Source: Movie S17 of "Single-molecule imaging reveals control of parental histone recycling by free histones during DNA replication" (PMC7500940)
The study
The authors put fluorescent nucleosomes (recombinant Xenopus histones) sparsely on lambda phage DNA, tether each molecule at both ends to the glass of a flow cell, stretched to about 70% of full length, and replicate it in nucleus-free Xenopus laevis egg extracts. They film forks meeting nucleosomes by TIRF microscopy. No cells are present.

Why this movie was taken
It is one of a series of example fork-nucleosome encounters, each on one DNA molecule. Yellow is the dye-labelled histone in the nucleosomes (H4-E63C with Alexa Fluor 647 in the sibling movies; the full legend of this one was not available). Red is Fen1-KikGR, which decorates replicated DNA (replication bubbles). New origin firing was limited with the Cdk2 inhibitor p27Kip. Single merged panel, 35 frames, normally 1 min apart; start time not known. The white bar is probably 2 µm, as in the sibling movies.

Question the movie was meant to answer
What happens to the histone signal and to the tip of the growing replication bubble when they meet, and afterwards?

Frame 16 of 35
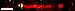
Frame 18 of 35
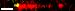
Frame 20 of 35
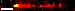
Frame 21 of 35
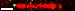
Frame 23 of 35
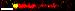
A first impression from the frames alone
The histone pair and fork tip move outward together, so the fork may have stalled at contact while the DNA moved. Seen: the pair is resolved in frames 12, 16, 18, 22 and 28. From frame 12 to 18 the outer spot moves outward about 1.1 µm and the inner about 1.2 µm, with spacing near 0.45-0.55 µm. The Fen1 edge makes most of its advance in a burst of about 1.4 µm over frames 14-17, faster than its earlier approach, then stops. Inference: simple pushing should move the inner histone first and close the gap to the outer one. Near-rigid movement instead suggests that the DNA itself moved, for example if the unreplicated left arm shortened as extract nucleosomes took up slack. The leftward fork could then have copied almost nothing after contact. A second possibility is that the fork drove a packed train of unlabelled nucleosomes lying between the two labelled ones.

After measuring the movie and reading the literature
A histone slide may partly be DNA moving
In one DNA molecule, two labelled histones about 0.4 micrometres apart ended up just over a micrometre further out together with the visible tip of a replication fork; in one of five sibling movies a histone far ahead of the fork jumped too, so part of this "slide" may be DNA moving, but without a fixed DNA mark this cannot be decided.

What cannot be tested comes first. No mark is fixed to the DNA on the left arm, and the two histone spots cannot be separated during the burst itself (frames 13-16 fail the fit). So whether the histones slid along DNA, or DNA carried them, is not decided by this movie.

What is seen, in one molecule: the fork tip comes close to a bright histone signal, waits, advances about 1.25 µm in frames 14-17 and then stays. The paper draws this as stalling then sliding, and notes a second stall (Fig. 4F). The signal behaves like two emitters: a two-spot fit passes in 18 of 29 frames, against 8 of 39 for lone histones in siblings. Before the burst (7 frames) and after it (10 frames) the spacing is 0.42 ± 0.09 and 0.43 ± 0.12 µm; outer and inner shift 1.28 and 1.26 µm. A Fen1 spot at px 60 stays still, so this is not drift.

Why consider DNA motion? A histone riding the replisome would not simply move another 0.4 µm ahead, and a touching nucleosome train would need more than half of the nucleosomes estimated for the whole molecule. In 1 of 5 sibling movies, S16, a free histone about 2 µm ahead jumps 1 µm outward while the fork-borne one jumps 1.3 µm. In S11, histones shift up to 1 µm without fork contact.

What went against it? S16 is one event: its step correlation turns negative without the jump and rebound, and its spacing shrank by 2 px. In S10 the outer histone travelled 3.3 px while the slid one travelled 16.1. The S17 burst, nominally 1.67 kb/min, exceeds 8 of 10 sibling tips, but not S16 left or the less reliable S14 left. Both bubble ends moved outward, Fen1 total rose 1.7-fold, and the tip's average over frames 8-19, about 0.78 kb/min, is ordinary. These fit real copying, so "almost nothing copied after contact" is unlikely. The last stop may be the template's end, which the paper names as typical for persistent stalls.

I therefore rate mixed fork advance with DNA displacement at about 40%, equal to genuine sliding. The nearest paper I opened is the source itself; it offers pushing, piggybacking or serial transfer. What remains new is a measured pair in one molecule and a caution about reading tip tracks, not evidence about sliding events in general. A fixed DNA mark would decide it.

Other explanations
1. Genuine restart with sliding, the paper's label: about 40%. For: Fen1 total up 1.7-fold, time-averaged rate normal, and a fast tip step is not unique (S14 left, S17 right, a check, both noisy). Against: the outer spot shifts as far as the inner.
2. Packed train of unlabelled nucleosomes driven ahead: about 5%. 0.43 µm of touching nucleosomes at about 11 nm each is about 39 (my arithmetic, size from established knowledge), against an estimated 70 on the whole molecule.
3. The pair is partly a localisation, blinking or image-processing effect: about 15%. For: 21% false-positive rate of my rule; spacing only 2.5 px; denoising and rolling-ball background used. Against: 18 of 29 frames pass, and the outer position appears alone in frames 19 and 21.
4. Stage drift: excluded within frames 16-22.
The final stop may be the end of the template: the paper says persistent stalls typically occur there. Not testable without a tether mark.

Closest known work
Nearest: PMC7500940 (opened), the source. Same molecule, same stall-slide-stall; it does not describe the pair or separate DNA motion from sliding. What is left as new is only that measurement and caution, from one molecule.
PMC8056035 (opened in passages): review; same outcomes, and states that nucleosome formation removes slack from doubly tethered DNA in extract. Does not apply this to fork tracks in the passages read.
PMC10041109 (opened in passages): optical tweezers; extract compacts DNA within 30 s, decompaction steps about 66 nm. No replication; many such steps would be needed for 1.2 µm.
PMC12839341 and PMC12639105 (openings only): review of histone recycling and a CMG model; no tethered-DNA displacement in the openings.
Searches in checks found no paper separating the two motions.

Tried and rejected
Field drift: rejected. Whole-bubble translation: rejected, right edge moves the other way. Fen1 dilution as a test for stretch: a conserved-total stretch fits worse than constant density (47 against 25), which goes against pure DNA stretch, but total follows length in all four movies tested (r 0.93-0.97), so it is weak. S16 step correlation: does not survive removal of the jump and rebound. Burst speed as a signature of DNA motion: not unique, since S14 left and S17 right also give fast, noisy steps. My first spacing of 0.50 µm used chosen frames and is replaced by 0.42-0.43 µm.

